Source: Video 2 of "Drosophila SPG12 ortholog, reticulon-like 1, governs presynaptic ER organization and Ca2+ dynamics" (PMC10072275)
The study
Rtnl1 encodes a protein that shapes tubular endoplasmic reticulum (ER) and is related to a human gene mutated in Hereditary Spastic Paraplegia. The authors study larvae without functional Rtnl1 and examine ER and calcium at motor nerve terminals, and transmission to muscle.

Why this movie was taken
It is a readout of synaptic transmission in an Rtnl1[18] mutant; Video 1 is the wild-type counterpart. A dissected third-instar larva is filmed by widefield microscopy at a neuromuscular junction (muscle 1, Type Is terminals) while the cut nerve is stimulated electrically at 1 Hz. Green: SynapGCaMP6f, a calcium sensor in the postsynaptic muscle membrane, brighter when calcium rises. Magenta: tdTom::Sec61β, an ER marker expressed in the Type Is motor neuron. The muscle can contract and move the image. Single panel; the printed clock runs from 00:00 to 00:19 (seconds), and the stimulation period is labelled "STIM". Acquisition 50 frames per second. Scale bar 10 µm.

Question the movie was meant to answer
Does postsynaptic calcium change during low-frequency nerve stimulation in this mutant and, if so, when, where and by how much?

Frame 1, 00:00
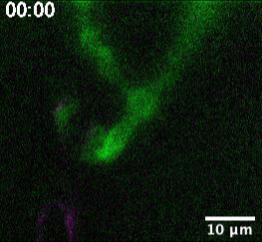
At rest, the muscle holds calcium low beneath its motor terminals, and no "STIM" label is showing, so this frame gives the baseline. At this glutamatergic synapse, an action potential opens presynaptic calcium channels, vesicles fuse, and glutamate opens muscle receptors that pass calcium as well as sodium. SynapGCaMP6f, tethered in the postsynaptic membrane, reports that calcium entry, so its brightening reads out release plus receptor response. Its resting glow mainly shows where sensor-rich membrane folds around boutons: a branched, Y-shaped arbor with a brighter end, and a small separate patch beside it. The brighter end could reflect more membrane or better focus as easily as higher calcium.

Sec61β marks ER inside the Type Is neuron. It appears as a thin, looping strand away from the arbor, probably axon, and faintly at the edge of the small patch and near the arbor's bright end. The main arbor has little visible ER marker, so much of it may be muscle membrane facing a Type Ib terminal, which would carry the sensor but not the marker; dim or out-of-focus ER is the alternative.

Stimulation at 1 Hz will test whether mutant terminals lacking functional Rtnl1 still evoke a postsynaptic calcium rise with each pulse, where, and how large.

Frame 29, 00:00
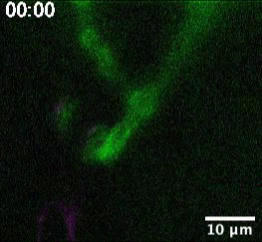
The muscle stays at rest: with no "STIM" label yet, no site gains postsynaptic calcium over this roughly half-second. SynapGCaMP6f keeps the same pattern along the branched arbor and the small patch, but dims a little everywhere, by about 3 to 10% along the neck, branches and bright end. A loss shared by so many sites is more likely bleaching of the sensor than falling calcium. The small patch loses more, about a fifth, so it may also be recovering from a local calcium signal that began before the recording. The arbor holds its position, so the muscle is not visibly contracting.

The cut motor axon is therefore giving no sign of firing on its own, which makes this a usable baseline for the pulses to come. In other recordings with this kind of sensor, single vesicles released spontaneously produce brief, local flashes, although it misses roughly four in ten of them [PMC12224541]. No new one stands out here, but the interval is short.

The faint Sec61β signal persists at the edge of the small patch and beside the arbor's bright end, which supports reading these as real Type Is ER, and so probably as the sites of Type Is boutons.

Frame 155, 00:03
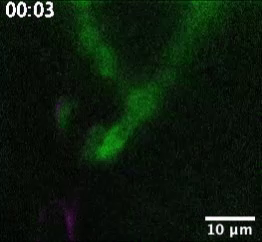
Before any stimulus, the muscle takes up calcium in brief, single-site bursts, probably as the terminals release vesicles spontaneously. No "STIM" label has appeared, the arbor has not moved, and no SynapGCaMP6f rise is shared across the synapse.

The clearest burst brightens a spot about 2 µm across on one branch of the main arbor near 1.2 s, nearly doubling the local signal. Others follow at one edge of the arbor's bright end (2.2 s), along the shaft beside it (2.4 s), on the side lobe next to the faint Type Is ER (2.6 s) and again on the branch (3.0 s). Most rise in 0.1 to 0.3 s and fade over about 0.3 s while membrane a few micrometres away stays steady, so neither a focus shift nor an action potential, which would engage many sites at once, explains them well. Each probably reflects receptors opening opposite one or a few release sites.

Bursts on the branch and shaft show that the main arbor, which has little visible Type Is ER, also carries working receptors and a terminal able to release. In other work both Ib and Is terminals do this at rest, Ib more often [PMC12641814], so a Type Ib identity remains plausible.

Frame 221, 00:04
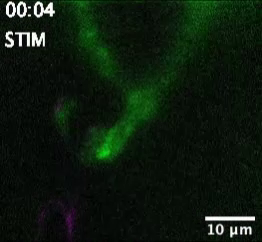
Stimulation has now begun ("STIM" is showing), but the muscle has not yet produced a synapse-wide calcium rise. SynapGCaMP6f stays near baseline along both branches, and the arbor has not been pulled by contraction. The label has only just come on, so the first pulse has probably not taken effect.

Local calcium signals continue instead. Before the label, membrane at the small patch beside the Type Is ER brightened to nearly twice its resting signal around 3.5–3.8 s, then faded over about 0.3 s while the main arbor stayed steady and the tissue barely moved. This fits spontaneous vesicle release at a Type Is bouton, because that patch borders Type Is ER.

A second spot, roughly 2 µm across, now stands out at the tip of the arbor's bright end. It had been strengthening for several tenths of a second before the label appeared, so it is more likely spontaneous release, or a slow local change at that tip, than the first evoked response.

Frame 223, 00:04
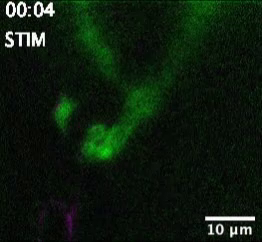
The muscle now shows what is probably its first nerve-evoked calcium rise, confined to particular boutons. SynapGCaMP6f brightens over the whole small patch and, in the same frame, over the side lobe next to the arbor's bright end. These are separate sites several micrometres apart, so a shared action potential explains them better than chance single-vesicle events. One more pulse-locked repeat would settle it.

Both sites are where faint Type Is ER was seen, which supports calling them Type Is boutons. The side lobe lights up as a ring with a dim centre, as expected if sensor-bearing muscle membrane wraps a bouton that itself carries no sensor. The mutant's Type Is terminal can therefore probably still release glutamate without functional Rtnl1.

The main arbor and both branches stay near baseline, although they took up calcium locally before stimulation, so sensor and receptors work there. If they face a Type Ib terminal, its axon was probably not recruited: at muscle 1 the two axons can be recruited separately and each depolarises the muscle by a similar amount [PMC7424871], so release too weak to detect is less likely. The earlier tip spot persists beside the ring without strengthening. The arbor holds its position, so contraction does not explain the brightening.

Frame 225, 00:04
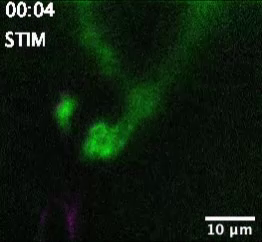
The muscle's calcium rise is now stronger and fills the membrane around the probable Type Is boutons, as expected when an action potential releases glutamate at many sites at once. SynapGCaMP6f brightens across the small patch and around the whole bouton cluster at the arbor's end. The earlier tip spot no longer stands out, because the membrane around it has caught up. The neck next to the cluster, the main arbor and both branches do not change beyond the noise. This keeps the response selective and argues against a general rise in muscle calcium.

The tissue also shifts by under half a micrometre and the Sec61β strand blurs, so a weak contraction or focus change has probably begun. That could sharpen the cluster and exaggerate its rise, but would not easily brighten two separate sites this much, and the rise began before the shift. The Rtnl1 mutant terminal therefore probably transmits. A fall and another rise about a second later would confirm pulse locking.

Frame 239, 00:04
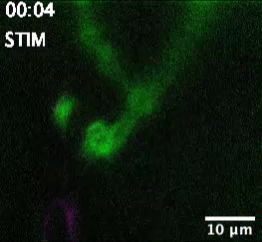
The muscle is now clearing calcium from the membrane around the probable Type Is boutons. SynapGCaMP6f first keeps rising, peaking about 0.15 s after the response began, at roughly three and a half times its resting level in the small patch. It then fades over the next 0.2 s at both sites, losing about two fifths of the rise in the patch and a quarter in the cluster's ring, which still glows. At this synapse glutamate receptors normally close within milliseconds, so the slower fade probably reflects buffering and extrusion of calcium together with the sensor's own unbinding, not lingering transmitter release.

Because the two separate sites fall together, as they rose together, one nerve impulse remains the best explanation. The rise and decay also show that the mutant's postsynaptic side handles a brief calcium load.

The neck and branches neither rise nor fade clearly. The tissue, after being pulled by up to about half a micrometre, is moving back, so the weak contraction is probably relaxing; this could slightly exaggerate the bouton decline. Pulse locking still needs a second response.

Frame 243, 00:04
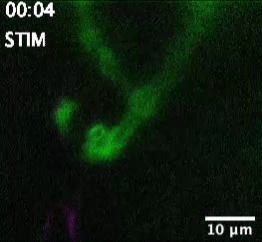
The muscle's calcium keeps settling in both responding sites while the tissue relaxes toward its starting position. SynapGCaMP6f shows no new shared rise: the small patch dims slightly and the cluster's ring more clearly, in line with continuing calcium clearance, yet both stay well above their resting level. The neck and branches, which did not respond, keep much the same brightness.

The branch lies almost back where it was before the response, while the Sec61β-marked ER loop still sits about 0.3 µm from its start. The twitch is therefore subsiding, and the axon lags a little, perhaps because it is less firmly anchored to the muscle than the terminal.

The ring, the neck's rounded edge and one branch look crisper here, so focus still affects the finest detail. The sharper ring supports sensor-bearing muscle membrane wrapping a bouton.

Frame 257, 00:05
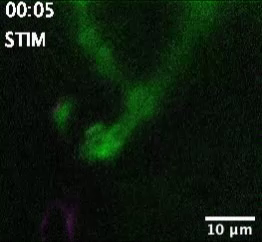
The muscle has now cleared most of the evoked calcium from beneath the probable Type Is boutons. Over roughly 0.3 s, SynapGCaMP6f fades to about a sixth of its peak rise in the small patch and about a third in the cluster's ring, while the neck keeps much the same brightness, so the loss is again selective for the sites that responded. The cluster's base stays brightest, much as it was before stimulation, probably because sensor-rich membrane is dense there.

As the sensor signal falls, faint Sec61β reappears along the edge of the small patch and on the ring. The neuron's ER was probably masked by the brighter calcium signal rather than newly arrived, and its position again supports Type Is identity.

The ring dims while its outline remains resolvable, so leftover calcium contributes to its glow, and it clears a little more slowly than the patch. Slight tissue movement continues, and no second shared rise has appeared, so pulse locking remains untested.

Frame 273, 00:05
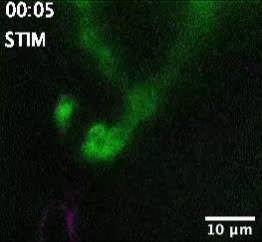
The Rtnl1 mutant's Type Is terminal has now probably fired again, and the muscle answers with a second calcium rise at the same sites. SynapGCaMP6f brightens abruptly over both the small patch and the ring-bearing side of the cluster. This comes about one second after the first rise, as 1 Hz stimulation predicts, so pulse locking is now well supported, although two responses are a short series.

The rise is fast and the fall before it slow, as expected if brief receptor opening lets calcium in and slower clearance and sensor unbinding follow. About 15 to 20% of the first rise still remained when the second began, so the new response adds to a small residue.

The neck and both branches again fail to brighten. One spot on the main arbor beside the cluster did brighten briefly about 0.2 s before this response, out of step with the pulse, so it is probably spontaneous. That fits a Type Ib terminal able to release but whose axon is not recruited. The tissue moves only slightly, too little to explain two separate sites brightening together. Loss of functional Rtnl1 therefore does not abolish release here; whether it weakens it needs the wild-type comparison.

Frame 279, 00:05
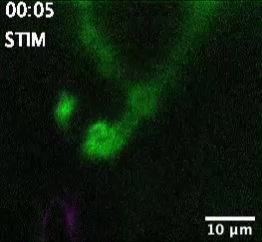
The muscle's second calcium response reaches its peak. SynapGCaMP6f is already at a plateau over the small patch, while the bouton cluster goes on brightening for about another tenth of a second, so calcium clearance and sensor unbinding have not yet overtaken the rise there. The patch peaks at about four fifths and the cluster at nearly nine tenths of the first response, and part of that height is residue from the first. The second pulse therefore added less than the first, perhaps through fewer vesicles released or a partly recovered sensor, with movement a smaller possible contributor.

By the end, the looping Sec61β-marked ER has shifted the same way as after the first response, but only by about 0.2 µm, and the branch by less. Because movement again follows the calcium rise, this is probably a weak nerve-evoked twitch. In insect muscle, contraction is driven by depolarisation, calcium-channel opening and release from internal stores, not by the local synaptic calcium this sensor mainly reports. Neighbouring muscles could also be pulling the tissue.

The neck becomes a crisper, rounded outline without brightening like the cluster, which fits a focus change during movement rather than a new site responding.

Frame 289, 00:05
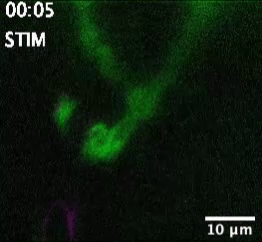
The muscle is clearing its second evoked calcium load from the same membrane that took it in. Over roughly 0.2 s, SynapGCaMP6f fades progressively in both the small patch and the bouton cluster, to a little over half of the second rise, so neither is back to rest. The neck and branches show no matching loss, so bleaching or a general drop in focus is a poor explanation. The fade resembles the first in pace and place, which suggests that removing calcium after one pulse does not hinder removal after the next, as far as two responses can show.

As the cluster dims, its ring stands out again around a dark centre, and faint Sec61β signal reappears along the ring and the patch's edge. This supports the earlier view that Type Is ER was masked by sensor brightness.

The Sec61β-marked ER loop is displaced by about 0.3 µm and the main arbor by less, so the second twitch is weaker than the first. That could alter the apparent decay slightly, so its exact rate is uncertain.

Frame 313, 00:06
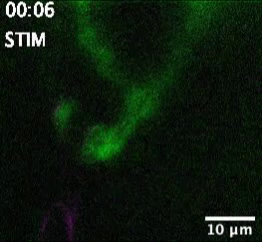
The muscle has cleared most of its second evoked calcium load. Over about half a second, SynapGCaMP6f fades gradually in the small patch and around the cluster's ring to within about a fifth of its peak rise, while the neck changes little. The base of the cluster again stays brightest, much as it did before stimulation, which supports reading its glow as dense sensor-rich membrane rather than trapped calcium.

This late fade is slower than the rise, with no second bump at the responding sites. The Type Is terminal therefore gives no visible sign of a large delayed burst of release after the pulse. One spot on the main arbor beside the cluster brightens briefly around 5.9 s while both Type Is sites are fading, so it is probably spontaneous release at the other terminal. About the same small residue remains as after the first pulse, which suggests that calcium is not building up appreciably at 1 Hz.

Faint Sec61β-marked ER again shows at the patch's edge, and the main arbor is back near its starting position, so the twitch has largely subsided. The ring's final loss of contrast may still include slight defocus.

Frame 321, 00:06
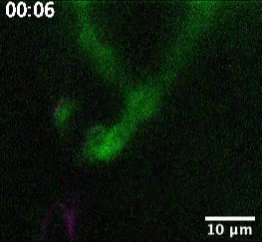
The muscle settles to rest beneath the probable Type Is boutons, and no third calcium rise has begun. Over a few tenths of a second at most, SynapGCaMP6f loses a little more signal in the small patch and around the cluster's ring, while the neck and branches hold steady, so the last evoked calcium is probably still being removed from the sites that responded. Sec61β-marked ER shows more clearly along the patch's edge as the sensor dims.

The "STIM" label has now gone off. My previous note assumed a third response was coming, but that is no longer safe: the period may have held only two effective pulses, or a last response may still be due, since roughly a second has passed since the second rise began. If the synapse stays quiet from here, that would strengthen the case that the two shared rises depended on nerve stimulation rather than spontaneous firing. Smaller single-site signals could still continue, as they seemed to before stimulation.

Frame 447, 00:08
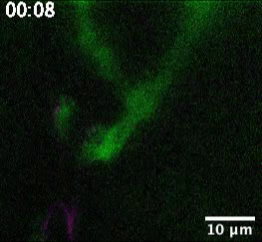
The nerve-evoked response stops once stimulation ends. Over about two and a half seconds, long enough for two more 1 Hz pulses, the muscle shows no calcium rise shared by the small patch and the bouton cluster. Each evoked response took roughly half a second or more to fade, so a full-sized third one has not been missed. This strengthens the case that the two shared rises depended on nerve stimulation, and the mutant axon shows no sign of firing on after the pulses. The last of the evoked calcium drains slowly, reaching baseline near 7 s.

Release does not stop altogether. Around 7.5–7.8 s, SynapGCaMP6f brightens in turn at a spot on the main arbor's shaft, over the cluster's ring and at the edge of the neck, each for about 0.3 s and without the small patch joining in. Their separate timing and small size fit spontaneous vesicle release at both terminals better than defocus.

The cluster's base keeps its steady glow, again suggesting dense sensor-rich membrane rather than trapped calcium. The arbor and looping Sec61β-marked ER barely move, consistent with the earlier movement having been an evoked twitch.

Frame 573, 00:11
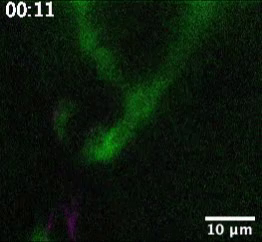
Without nerve pulses, the muscle shows only local calcium signals for the next two and a half seconds, with no SynapGCaMP6f rise shared by the small patch and the bouton cluster. The mutant axon is therefore still not visibly firing on its own.

Single sites keep flashing. The top of the cluster's ring brightens near 9.2 s, the lower end of the small patch near 10.6 s and the cluster's outer edge near 11.1 s, each about 2 to 3 µm across and gone within about half a second; a weaker flash appears at the base of one branch near 9.7 s. They come at different moments, so spontaneous vesicle release explains them better than an action potential, and they occur on probable Type Is boutons as well as on the main arbor.

Beside the Sec61β-marked ER loop, a sensor-bearing patch emerges slowly from about 8.5 s as the loop itself drifts by about half a micrometre. It is probably postsynaptic membrane moving into focus, although slow calcium entry cannot be excluded. Averaged over these seconds, two faint ER strands run from the loop, one toward the small patch and one toward the cluster. This supports reading the loop as the Type Is axon supplying both responding sites.

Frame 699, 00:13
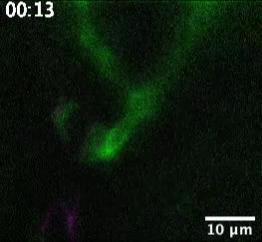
The muscle stays free of any shared calcium rise for another two and a half seconds, so the mutant axon still shows no sign of firing without stimulation.

The sensor-bearing patch beside the Sec61β-marked ER loop fades over roughly a second and does not return. It goes as the loop drifts back toward its earlier position, just as it came when the loop moved away, so tissue drifting through focus is the better explanation than a slow calcium signal.

Spontaneous local signals continue at both kinds of site. At the cluster's base, SynapGCaMP6f brightens as a spot about 2 µm across near 12.2 s and fades within about half a second. One branch flashes near 12.5 s at the place that flashed before stimulation, which suggests a release site, or group of sites, that is active repeatedly. The small patch brightens weakly at several points around 13.5–13.7 s. The base looks concentrated again at the end, and since the tissue has moved by less than 0.1 µm, another release is at least as likely as a focus change.

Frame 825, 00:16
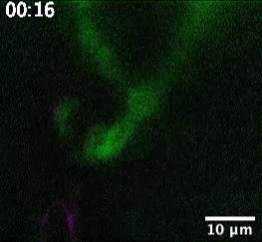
Between stimuli, the muscle stays near resting calcium for about two and a half more seconds, apart from spontaneous, single-site signals. Near 14.0 s, SynapGCaMP6f brightens at two separate spots, on the main arbor's shaft and at the cluster's base, and the shaft flashes again more weakly near 14.8 s. Around 15.3 s a spot of roughly 2 µm in the small patch almost doubles its signal, then falls back within about 0.4 s. The rest of the arbor stays steady and the tissue barely moves, so local vesicle release explains these better than a focus shift. The patch borders Type Is ER, so the mutant Type Is terminal can probably still release glutamate without a nerve pulse.

The bouton cluster does not join in with the ring-wide rise seen during stimulation, although its base again looks compact. Release and small focus changes are hardest to separate there, because the membrane is always bright. By the end, the small patch has dimmed again, with no sign of a shared action potential. The Sec61β-marked ER loop keeps its shape, with no visible ER remodelling.

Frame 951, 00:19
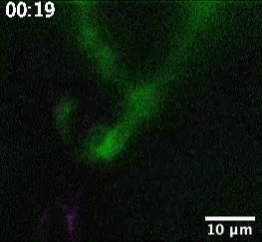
For about two and a half more seconds, the muscle shows no calcium rise shared by the small patch and the bouton cluster. With roughly 13 s since "STIM" went off, the only two shared rises fall within the stimulation period, which makes spontaneous firing a poor explanation for them.

The probable Type Is boutons still take up calcium locally. Near 18.4 s, SynapGCaMP6f about doubles in a spot of roughly 3 µm at the upper part of the small patch, within a tenth of a second, then fades over about 0.4 s. The tissue does not move measurably as it appears, so vesicle release is a better explanation than a focus change. A separate spot at the cluster's base follows about 0.2 s later, and a weaker one near 16.6 s lies at the cluster's outer edge. The delay and the ring's lack of a full response argue against one impulse reaching both.

The Sec61β-marked ER loop keeps its place, so the terminal shows no lasting change from the pulses. The mutant's probable Type Is boutons therefore evoke local postsynaptic calcium rises that recover after each pulse and continue to release spontaneously. Whether the evoked rises are smaller than normal needs wild type.

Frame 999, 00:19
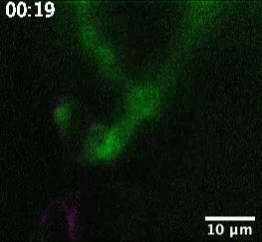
In its last second, the muscle again takes up calcium at single sites on the probable Type Is boutons, without a nerve pulse. Around 19.5 s, SynapGCaMP6f brightens along the upper and outer edge of the cluster's ring, within less than 0.2 s, then fades over roughly 0.3 to 0.4 s. The small patch does not join in, the neck and branches stay steady and the tissue barely moves, so spontaneous release of one or a few vesicles fits better than an action potential or refocusing. A weaker spot on the cluster's outer edge preceded it near 19.2 s.

In the final frame, a compact spot of about 2 µm brightens in the small patch, with its decay unseen. It comes about 0.4 s after the ring's signal, so it is probably a separate release.

No shared rise occurs. The mutant's Type Is terminal therefore keeps probable spontaneous release alongside the evoked responses.

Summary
At this synapse, a motor impulse makes the terminal release glutamate, which opens muscle receptors that admit calcium; SynapGCaMP6f in the muscle membrane reports that entry. From 0 to about 4.4 s no rise was shared across sites, but single spots about 2 µm across flashed, on the probable Type Is boutons and on the main arbor. During "STIM" (about 4.4 to 6.4 s), calcium rose twice, roughly one second apart, in the small patch and the bouton cluster together. Both sites carry faint Sec61β-marked ER, joined by faint strands to the ER loop, so they are probably Type Is boutons and the loop their axon. Each rise took one to two tenths of a second and faded with a time constant near 0.4 to 0.5 s, as expected if receptors open briefly and calcium is cleared more slowly. The neck and branches did not join in. The tissue shifted by up to about half a micrometre after the first rise and less after the second, probably a twitch. From about 6.4 s to the end no shared rise occurred, while single-site flashes, probably spontaneous vesicle release, continued at both kinds of site. The neuron's ER loop showed no clear remodelling.

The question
Yes, postsynaptic calcium changes. When and where are clear: two rises about a second apart, the first as "STIM" comes on, confined to the small patch and bouton cluster. The 00:04 and 00:05 frames show both sites bright; the 00:00, 00:08 and 00:19 frames show them dim or near baseline, with the neck and branches changing little. Pulse locking is well supported but rests on two responses, and individual pulses are not marked. As for how much, on the displayed intensity scale the signal rose by about 2.5 times its resting value in the patch and 1.7 times across the cluster at the first response, then 2.1 and 1.5 times at the second. In the wild-type counterpart, boutons all along the terminal rose by at least 2.3 to 4.2 times, but its brightest membrane is clipped, so its true peaks are higher. The mutant responses may therefore be smaller, but region choice, focus and display settings differ, and one larva of each genotype cannot establish it.

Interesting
1. The main arbor carries the sensor and flashed spontaneously, yet did not respond to stimulation. So receptors and release work there, and its axon, probably Type Ib, was more likely not recruited than too weak: at muscle 1 the two axons can be recruited separately and give similar responses [PMC7424871]. Fairly sure of the selectivity, moderately sure of the reason. Test: label Ib and Is neurons separately, and raise the stimulus strength while imaging both.

2. Under a stimulation label of the same length, the wild-type terminal responded three times, the third as the label ended, whereas the mutant responded twice. The third pulse may not have been delivered, the mutant axon may have failed to fire, or release may have failed. Low confidence in any one cause. Test: record the stimulus trigger and a nerve or muscle potential alongside the calcium, in many larvae.

3. At least two dozen local flashes, most lasting about 0.3 s, occurred outside stimulation, resembling those in the unstimulated mutant movie. They probably report spontaneous release persisting without functional Rtnl1. Fairly confident, because neighbouring membrane stays steady and no equally strong dips occur, but whether each is one vesicle is unknown. Test: block impulses with tetrodotoxin, add a calcium-independent membrane reference, and record miniature potentials.

